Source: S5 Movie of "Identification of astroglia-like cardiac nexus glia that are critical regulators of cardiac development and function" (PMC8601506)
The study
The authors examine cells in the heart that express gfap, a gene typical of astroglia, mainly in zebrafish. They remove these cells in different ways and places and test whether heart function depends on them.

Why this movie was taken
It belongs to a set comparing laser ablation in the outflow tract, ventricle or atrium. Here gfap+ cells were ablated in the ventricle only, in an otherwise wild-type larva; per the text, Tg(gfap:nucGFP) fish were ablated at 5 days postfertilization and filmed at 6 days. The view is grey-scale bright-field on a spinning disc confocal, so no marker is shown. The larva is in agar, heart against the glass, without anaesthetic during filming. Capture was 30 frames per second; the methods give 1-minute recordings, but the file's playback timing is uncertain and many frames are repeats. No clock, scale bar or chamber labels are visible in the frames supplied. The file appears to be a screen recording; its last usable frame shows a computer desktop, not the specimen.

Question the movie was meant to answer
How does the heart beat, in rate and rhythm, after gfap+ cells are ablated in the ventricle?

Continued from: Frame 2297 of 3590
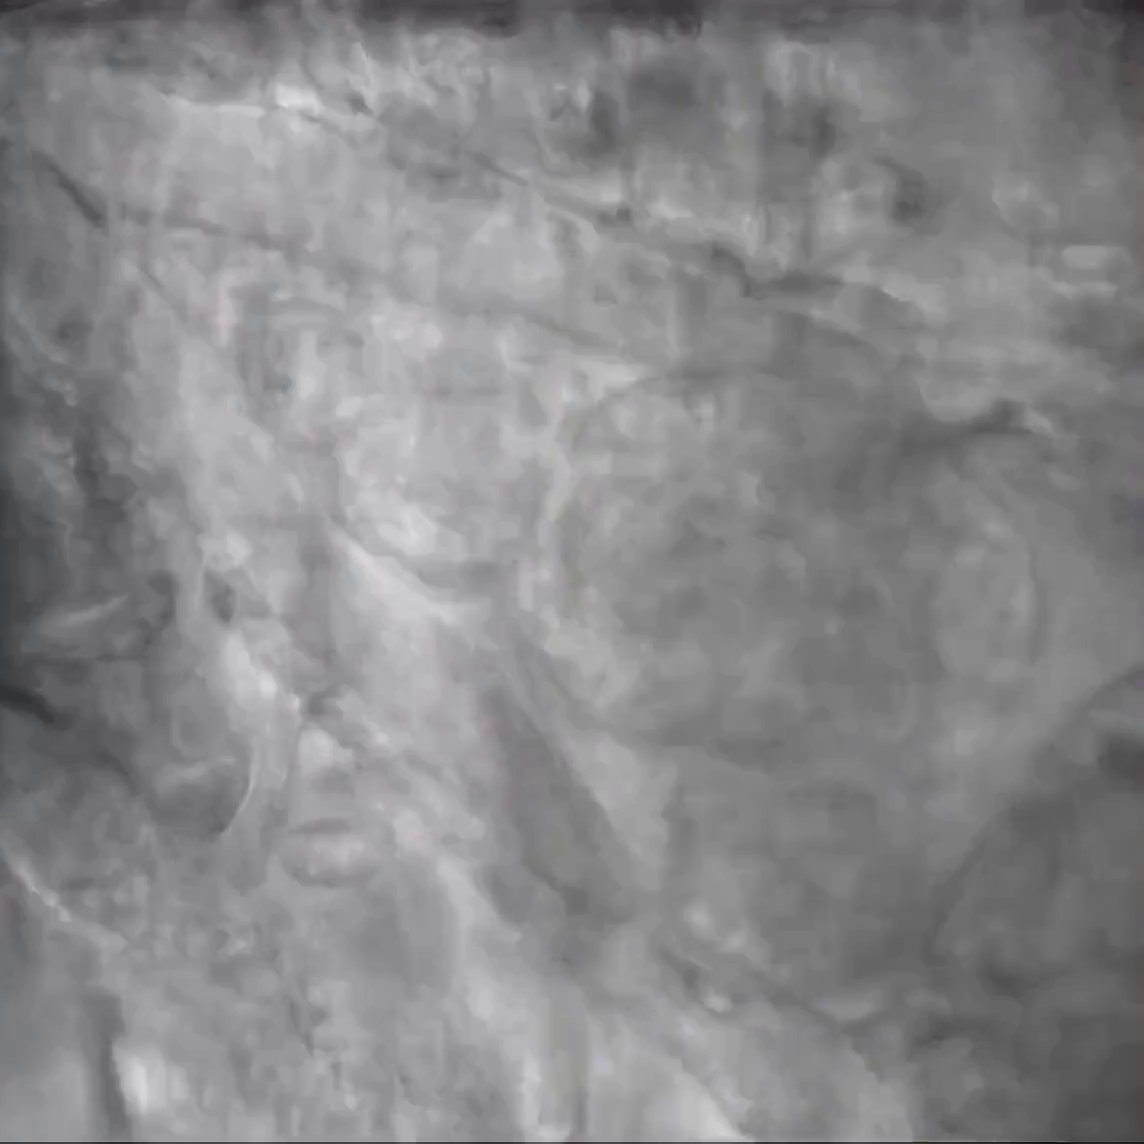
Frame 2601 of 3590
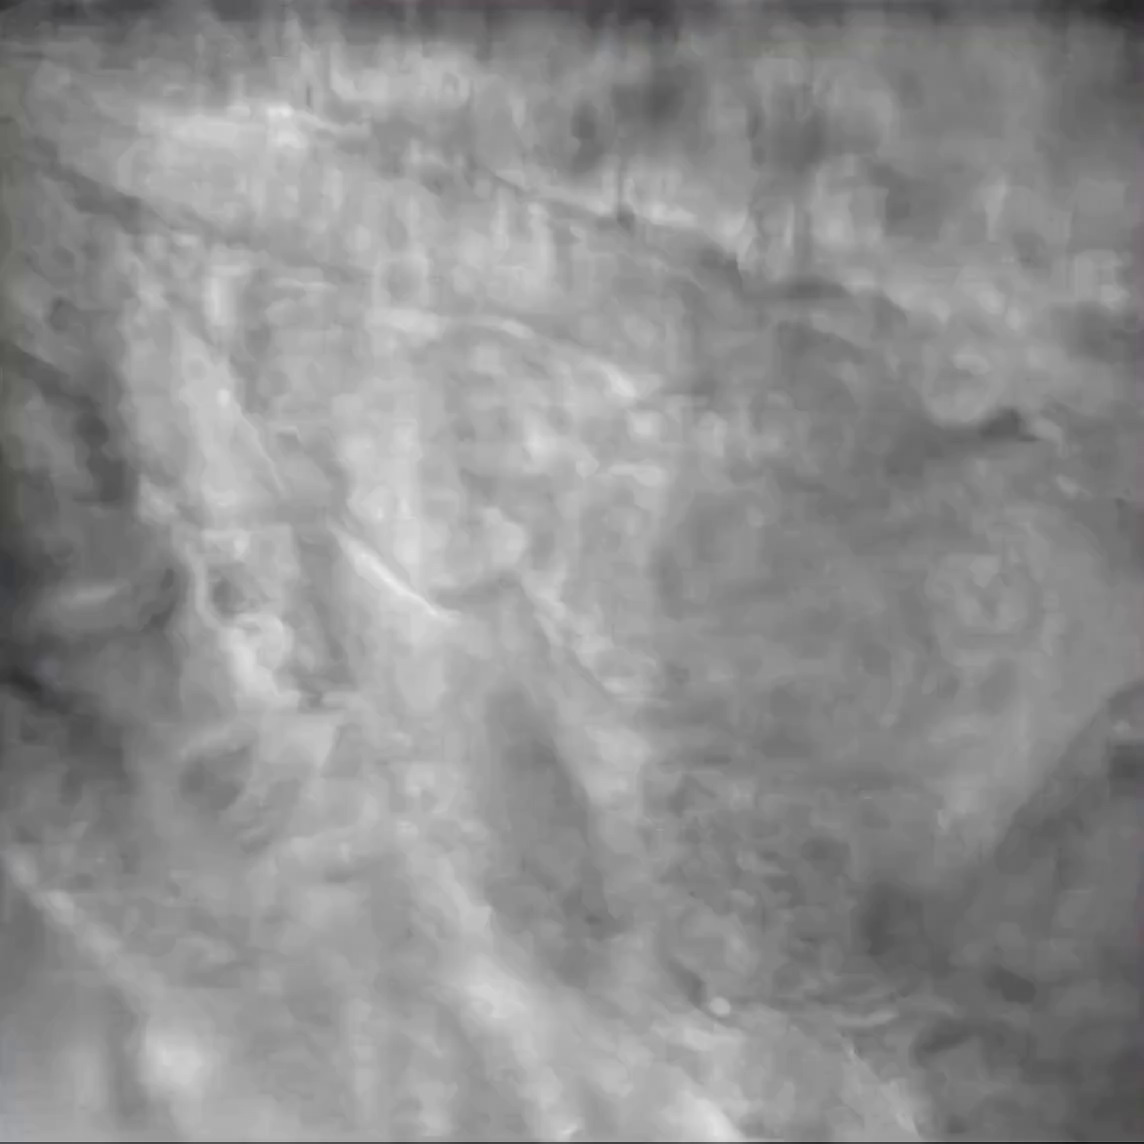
About 15 beats pass here at one per 20 frames, and the ventricle is now beginning to eject. The central compartment is broad beneath an arched upper wall, with its lower end against the anchored margin, so the bulbus is filling with ejected blood. The ventricle's near edge has started to draw back, although a curved contour still lies inside its far border, probably the wall of the far end, which shortens slightly later. The tissue below is darkening, as expected if the atrium refills while the ventricle empties.

In earlier moments the ventricle was contracted several times with a strong far crescent, and once round and pressing toward a narrow bulbus. Views about 51 frames apart are about two and a half beats apart, so a row of similar states is chance sampling and no pause.

The neighbouring tissue is displaced early and again now, but not in other drawn-back states, so jaw or gill movement still fits best. Beat spacing stays steady across the interval.

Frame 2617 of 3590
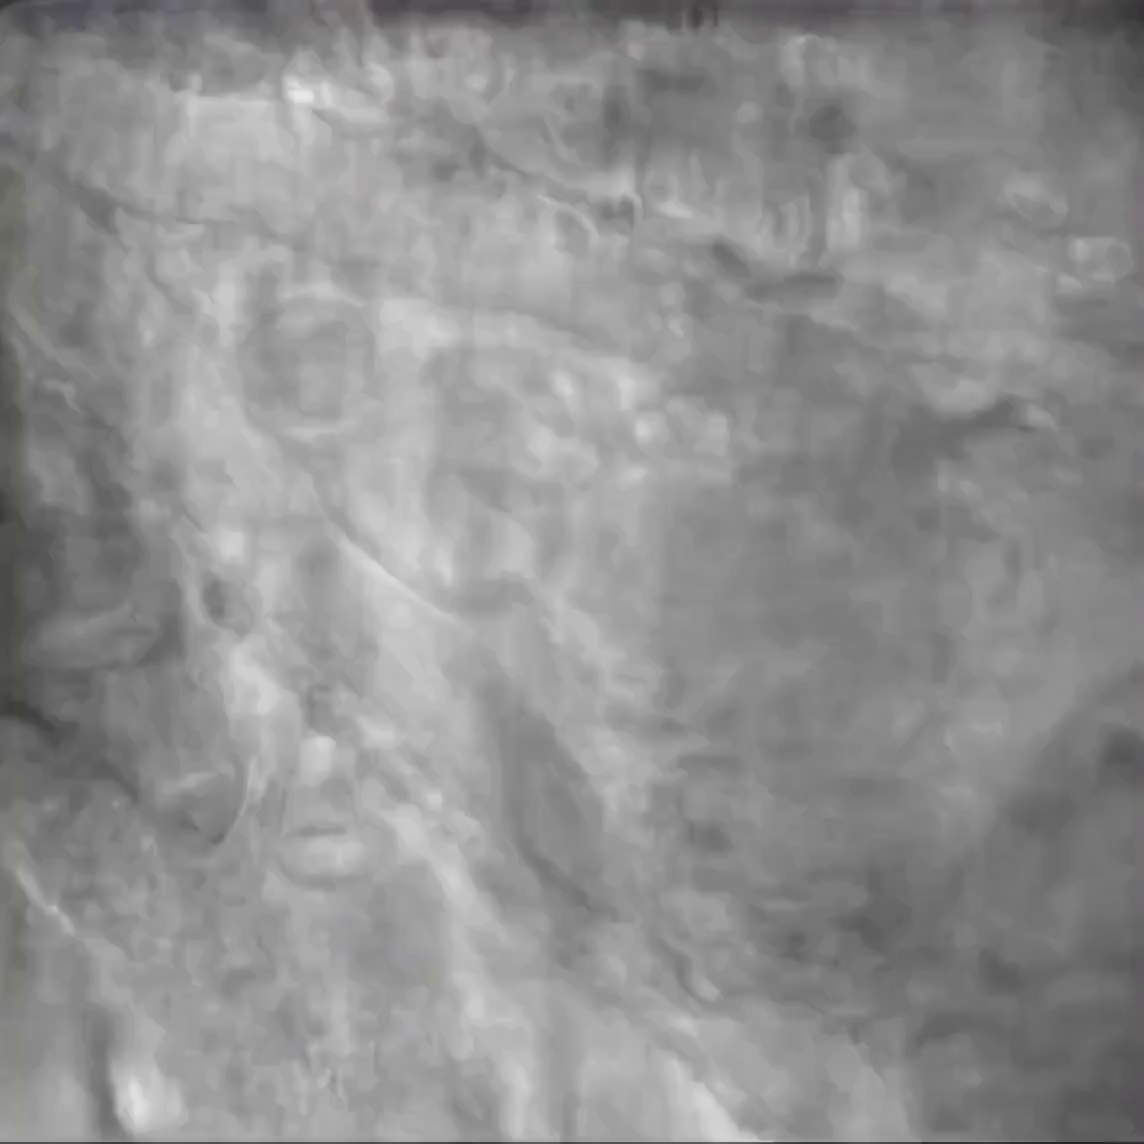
The heart runs through most of one beat here, and close samples let its order be followed. At the start the ventricle is ejecting and the bulbus has a full cup. A few frames later the cup has faded, the ventricle is contracted with a pale crescent at its far border, and dark tissue lies below it, so the bulbus has begun to recoil while the atrium fills. Next the ventricle is large and round, its near edge pressing toward a narrow bulbus, and the region below is pale because the atrium has emptied into it. By the end the near edge has drawn back again and the cup is full, as the next ejection distends the bulbus.

The interval covers about four-fifths of a beat, so the two full-cup states are slightly different stages of successive ejections and their spacing is not the beat interval.

The small upper structure is large and ring-like beside the full cup, which fits the outlet end of the bulbus being stretched. Neighbouring tissue is displaced both in ejection and with the ventricle full, again favouring jaw or gill movement. Coupling from atrium to ventricle to bulbus persists.

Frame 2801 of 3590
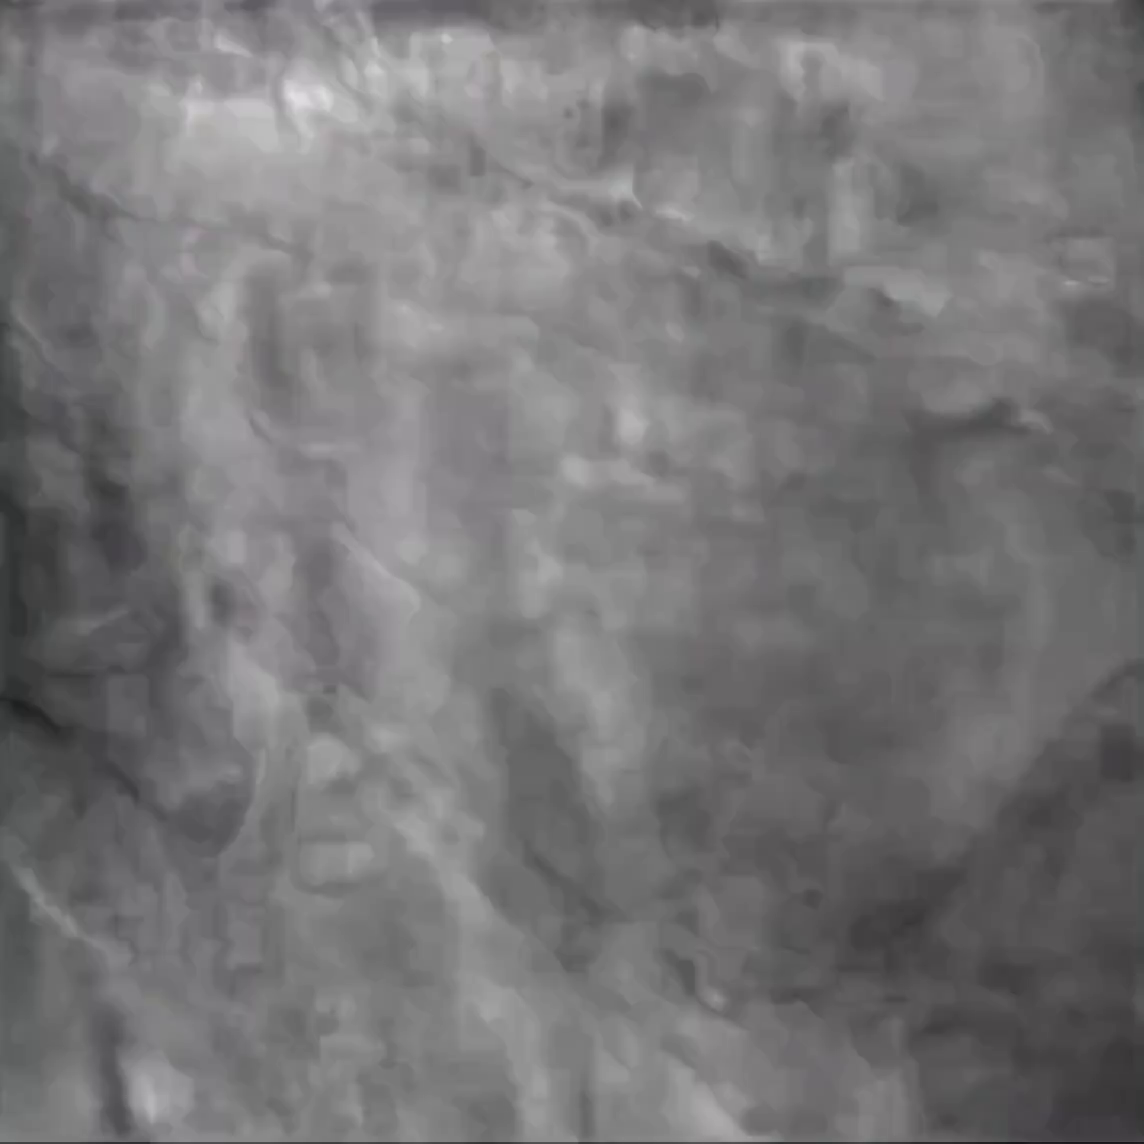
The ventricle beats about nine times here and is now contracted. It rounds up beside a narrow bulbus in some moments, with contracted states between, and the bulbus regains a rounded lower end shortly before the current frame. Now that end is indistinct, the ventricle's near edge is back and pale pericardial space lies beside the dark wedge, as expected late in ejection, when the bulbus has started to drain but the ventricle has not yet refilled.

The small upper structure is large and cup-like now and unrecognisable in the rounded-ventricle states. When many beats are aligned it is fullest just after the ventricle empties and smallest while the ventricle is full. An elastic bulbus that swells with each ejection and then drains would do this.

The neighbouring tissue shifts in the two rounded-ventricle states sampled, but over the interval its excursions also fall at other stages of the beat, so a heartbeat pull is not needed to explain them. The beat interval stays near 20 frames, with no sign of a pause.

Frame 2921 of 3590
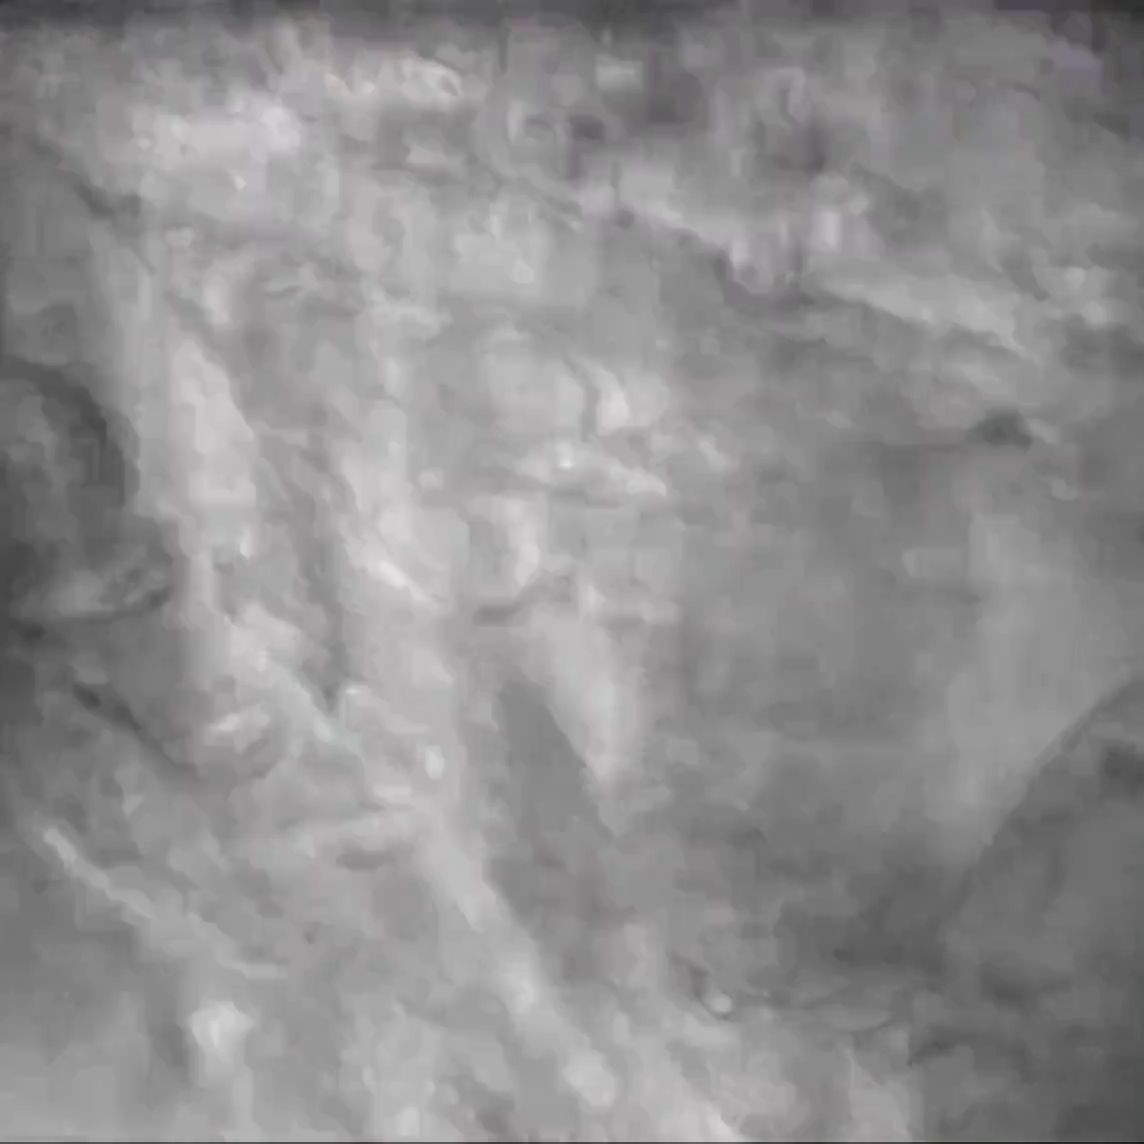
The heart completes about six beats here, filling and emptying as before. The ventricle rounds up and presses toward the bulbus in several beats, with the atrial region below pale, and contracts between them with a strong far crescent. It is contracted now. Views taken 20 frames apart show it drawn back repeatedly only because that spacing nearly equals the beat, so each view catches the same stage.

The neighbouring movement is again separate. The round-ended structure and adjoining mass shift toward the heart early, return, and shift further now, along with the oblique band on the far side of the chambers. This breadth fits a jaw, gill or body movement in the unanaesthetised larva. Some shifts occur with the ventricle contracted and others with it full.

The small upper structure becomes indistinct in both strong shifts, so tissue movement can take it out of focus. It still flattens and becomes ring-like between them, as the end of a bulbus would when it fills and drains with each beat. The rhythm shows no pause.

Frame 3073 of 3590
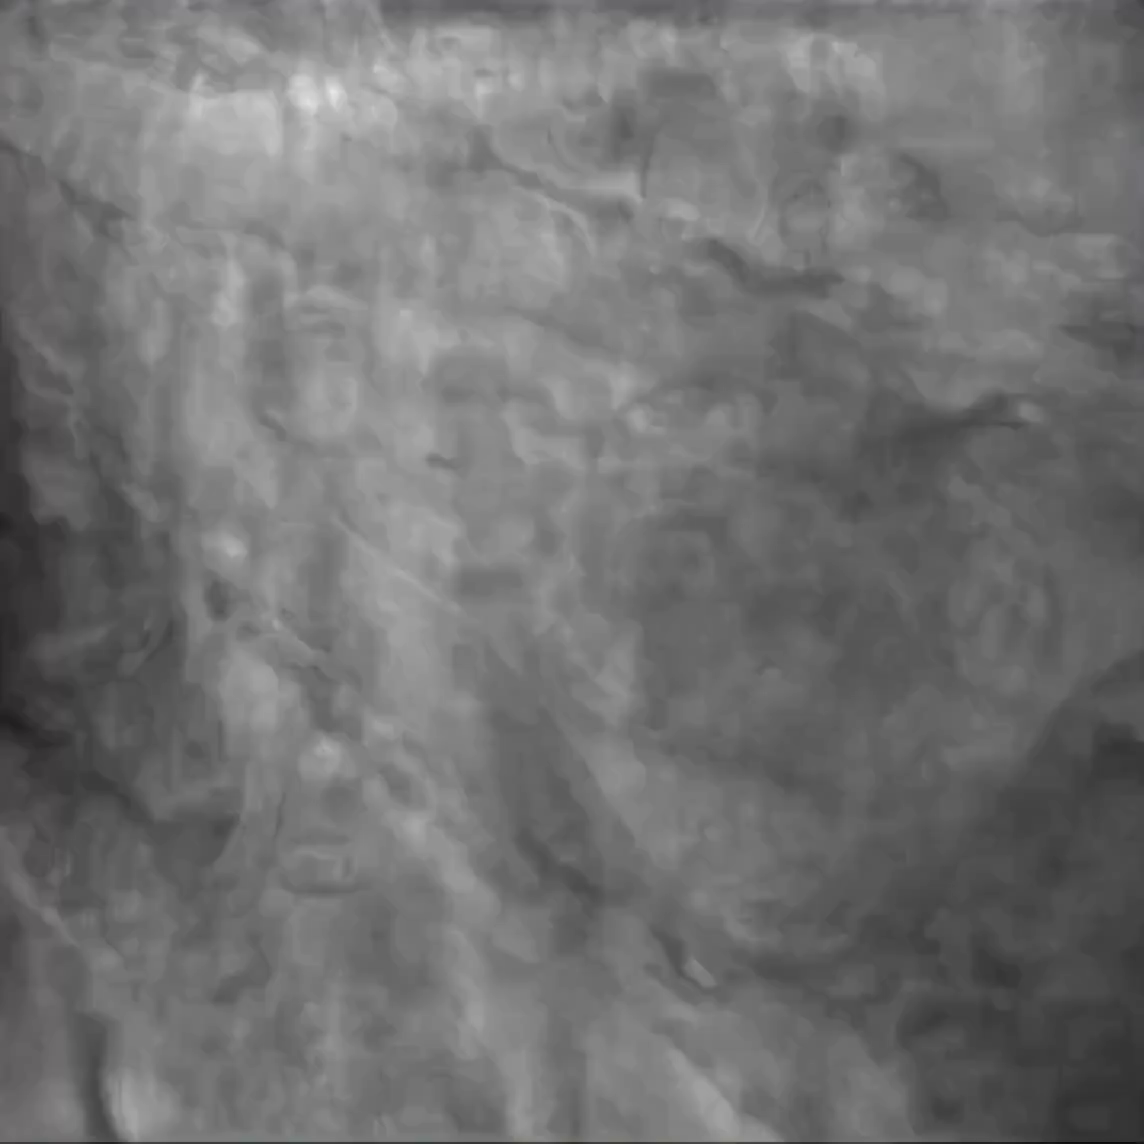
The ventricle is alternately emptying and filling, with a real change in volume, over between seven and eight beats. In some sampled moments it is contracted, with pale pericardial space beside the dark wedge and a pale crescent inside the far border. In others, including now, its near edge presses forward while a curved wall lies near the far border, and at one of these much of a round chamber wall can be followed. Both sides move outward together, so this is filling instead of a swing of the whole chamber. The region below is dark in the first state and pale in the second, as expected if the atrium holds blood during ventricular contraction and then empties.

The small upper structure is a broad ring in contracted states and narrower and elongated in rounded ones. Neighbouring tissue is at rest in these, so tissue displacement does not explain the change. The end of a bulbus that swells during ejection and drains afterwards does.

Two rounded moments 25 frames apart are neighbouring beats, not a pause. Coordinated filling persists a day after ventricular ablation.

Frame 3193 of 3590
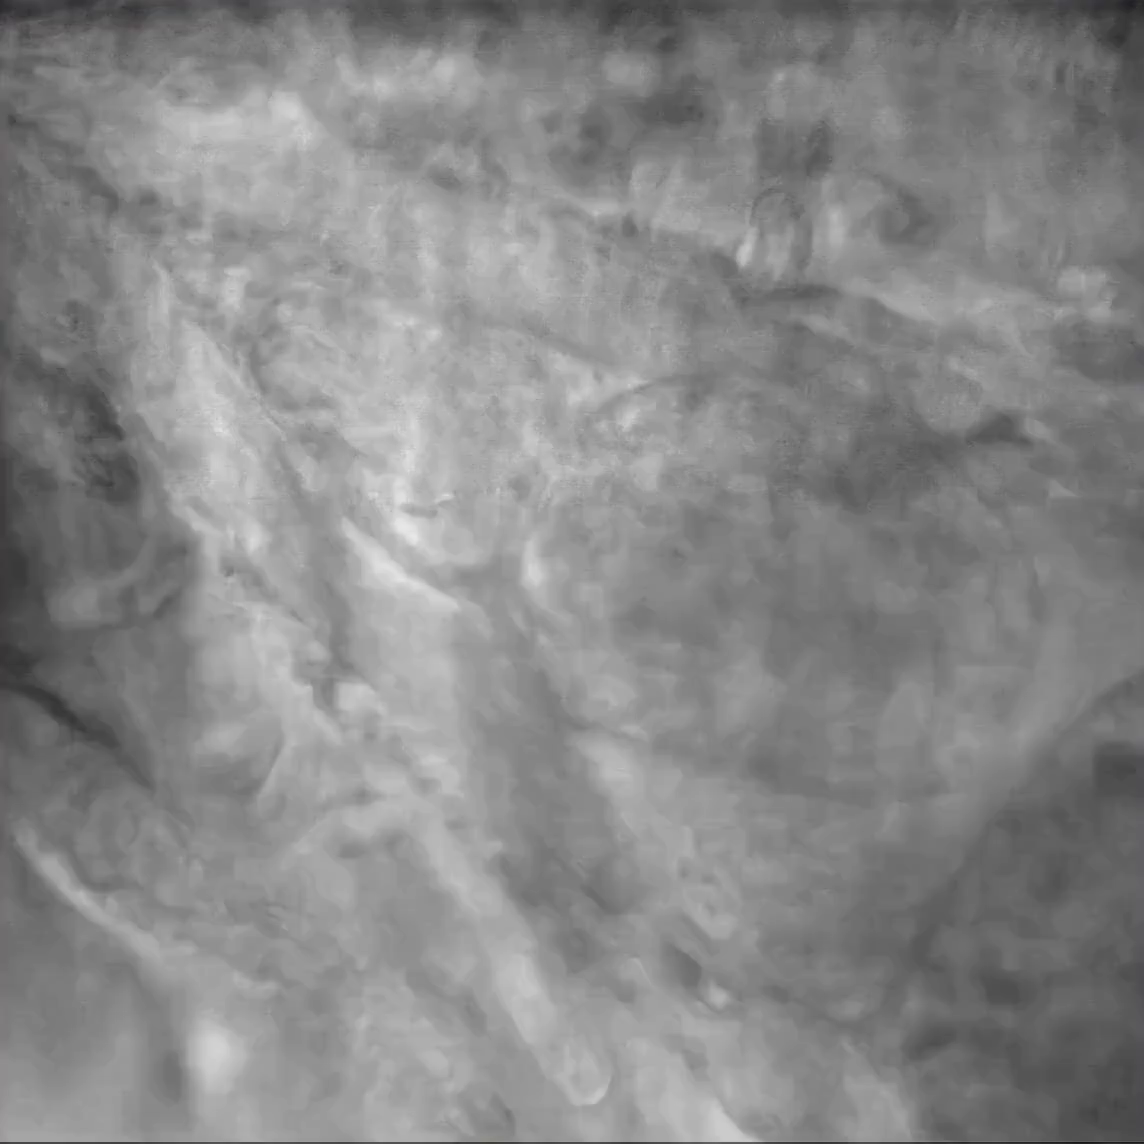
The ventricle fills and empties in about six successive beats and is full again now. It is round, with its near edge pressing toward the bulbus, in moments about 20 frames apart, and between them it is contracted with a strong pale crescent at the far border. The region below pales as the ventricle rounds up and darkens as it contracts, so the atrium still empties into it in turn.

The central cup, probably the bulbus, remains recognisable in many states but changes from broad to narrow, as an elastic chamber would when it is stretched by ejection and then drains. A narrow cup beside a rounded ventricle is the expected end of that drainage, so there is no need to suppose that two pumping chambers overlap. Views 20 frames apart repeatedly catch one stage of the beat, which makes the cup seem more constant than it is.

The neighbouring tissue is displaced both with the ventricle full and with it contracted, and at rest in many other states, again favouring jaw or gill movement over a heartbeat pull. Neither arrest nor a clear pause appears before the view ends.

